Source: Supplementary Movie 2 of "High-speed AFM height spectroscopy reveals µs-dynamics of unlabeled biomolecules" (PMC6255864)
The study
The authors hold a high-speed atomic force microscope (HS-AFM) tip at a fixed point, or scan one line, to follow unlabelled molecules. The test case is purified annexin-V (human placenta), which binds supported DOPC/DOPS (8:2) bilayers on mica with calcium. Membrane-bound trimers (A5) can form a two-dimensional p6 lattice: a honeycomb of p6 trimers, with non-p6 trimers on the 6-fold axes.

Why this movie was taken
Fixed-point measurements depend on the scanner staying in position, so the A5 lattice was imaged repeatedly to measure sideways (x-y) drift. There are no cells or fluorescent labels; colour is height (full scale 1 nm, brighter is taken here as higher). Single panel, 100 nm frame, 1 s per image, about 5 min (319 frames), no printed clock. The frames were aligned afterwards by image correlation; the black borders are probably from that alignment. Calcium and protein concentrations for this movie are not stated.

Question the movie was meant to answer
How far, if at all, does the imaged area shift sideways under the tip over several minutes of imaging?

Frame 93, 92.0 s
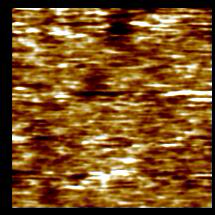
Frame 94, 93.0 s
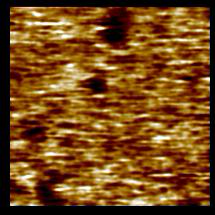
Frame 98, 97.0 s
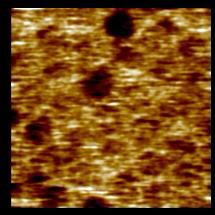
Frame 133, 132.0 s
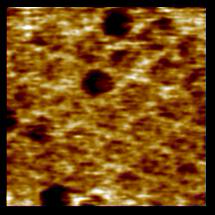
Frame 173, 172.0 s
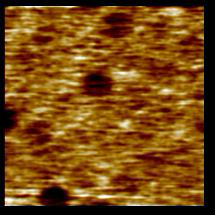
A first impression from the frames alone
Open cages fall into a quiet deep class and a notched or flickering class. Seen: the top site at 93-164 s and the bottom-edge site at 99-208 s are mostly uniformly deep. In the same scans, the left and often the middle site are shallower, striped or notched. At 54 s the middle site is round and deep while the left site is notched. The left site is partial for much of the movie, then round and deep from 274 s to the end. The top site is partial from 165 s for over 2 min. Inference: if brief binding from solution caused the flicker, every empty cage should flicker, yet the deep ones largely do not. The notched class may therefore hold something that stays: a displaced or tilted trimer, a monomer or dimer, or a mobile occupant that the tip partly sweeps aside.

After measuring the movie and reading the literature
Annexin lattice holes come in two depth states
In one movie of a honeycomb of annexin proteins on a membrane, three well-followed dark holes each switched between a very deep, featureless look and a shallower, streaky look, and the shallower look might mean that something loose is still inside or that proteins are rapidly coming and going.

Annexin-V trimers form a honeycomb on the membrane, with a loosely held extra trimer in each cage. A few cages in this drift-control movie are open. The first reader saw a quiet deep kind and a shallower, notched kind. The two depth states are there, but what the notched one contains cannot be told.

Three things limit the claim. The scale is clipped, so the movie cannot show that deep cages are still. Brightness around a hole changes too: after matching it, left and middle stay well separated (AUC 0.96-0.97) but top falls to 0.78. And a model of rapid exchange between vacant and filled fits the notched heights about as well as a steadily lowered occupant.

What is seen: all three cleanly followed cages showed both states. The middle was deep for five frames (52-56 s), unlike any of its 300 other open frames. The left was notched for minutes, filled for 11 s, then deep from 274 s; the top went from deep to notched at 165 s. In the same scan lines, a left-edge hole was deep while the left cage was notched, in 98.9% of paired rows, which line noise cannot explain. Notched streaks last longer than texture in filled cages but do not carry over to the next frame.

My lean, about 42%, is that deep cages are vacant and notched ones usually hold something mobile. Left and top notched floors lie only ~0.15-0.2 nm-equivalent below filled cages, whereas bare membrane should be nearer 2 nm down. Even the exchange model with a deep floor needs about 95% occupancy there; the middle cage instead fits about 50% with slower exchange. So the first reader's contrast between brief binding and a lasting occupant is not decided, although one uniform binding rate for every empty cage is disfavoured. Switches lean towards disturbed scans (p = 0.044), so the tip may trigger some. The bottom cage after 209 s is lattice damage.

The paper uses this movie only for drift. All six figures were opened; none treats open cages, though holes are visible in some images. The review file says this trimer binds and leaves with calcium. The nearest paper opened, PMC13088367, images these vacancies as one kind. The 2016 calcium-titration paper was not opened. Movie 1 shows no open cage by eye. Unclipped heights and fixed-point records on both kinds of cage would decide it.

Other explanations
1. Binding and unbinding at a rate set by a slow cage-specific state (lipid, calcium, neighbours): ~28%. For: fits as well as a retained occupant; the authors say this trimer binds and unbinds with calcium. Against: the same cage in the same solution turns fully deep. A single uniform on-rate for all empty cages is disfavoured, as the first reader argued, but clipping hides small or very brief events in deep cages.

2. Deep is another membrane state (lipid defect or PS-poor patch) and notched is the ordinary vacancy: ~13%. For: true depth is unreadable. Against: reversible 5-frame deep episode at the middle site. No independent evidence.

3. Imaging cause (tip, force, flattening, baseline): ~12% as the whole explanation. For: rim-matching weakens the top site (AUC 0.780); switches lean to noisier scans (p = 0.044), with 91-93 and 273 s among the noisiest; middle height correlates with noise (rho -0.37). Against: deep and notched holes in the same rows; sites switch at different times; left and middle survive rim-matching. The tip may still trigger real switches.

4. Lattice damage: ~5% overall; real at the lower left after 209 s.

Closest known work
Nearest opened: PMC13088367 (passages), which images vacancies from absent central trimers as dark depressions with weak, disordered hydration. Left as new: two depth states and switching of the same open cage.
PMC8217563 (passages): crystal holes as vacancies of loosely bound non-p6 trimers; no states in passages read.
PMC6255864 (source, opened): rotating non-p6 trimer, calcium-dependent binding of this site stated in the review file; no states of open cages.
PMC9778525 (passages): N-terminal tag weakens non-p6/p6 contact. PMC6957514 (passages): 6-fold trimer rotates and has different dynamics and calcium affinity. Neither shows vacancy classes in the passages read.
PMC9799019 (abstract opening only): inert and active vacancies in colloidal crystals, a loose analogy.
Not opened: the 2016 HS-AFM calcium titration (source ref. 27), the likeliest overlap, so novelty is provisional.

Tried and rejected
Line noise as the sole cause: same-row comparison argues against. Residual drift: 3-frame means shift <=1 px. Repeated frames: none (smallest consecutive difference 0.059, median 0.095). A fixed occupant in a set place: not supported; long averages have a smooth floor and the pattern does not carry over.
Withdrawn from my first report: that the 52, 165 and 305 s switches show no unusual noise (contrast percentiles 0.87, 0.73, 0.86, the higher of two frames), and that the height histogram argues strongly against exchange.
Discarded: the exchange fits printed in a check for floors >=1 nm (undefined values broke the sorting); redone in a check. Single-frame deep calls in the middle (120-121, 154-157 s etc.) are threshold crossings. For the middle's 5 deep frames, zero high rows is not informative (only ~1-2 expected). The automatic empty-cage search in Movie 1 was uninformative (dark rings mimic holes).

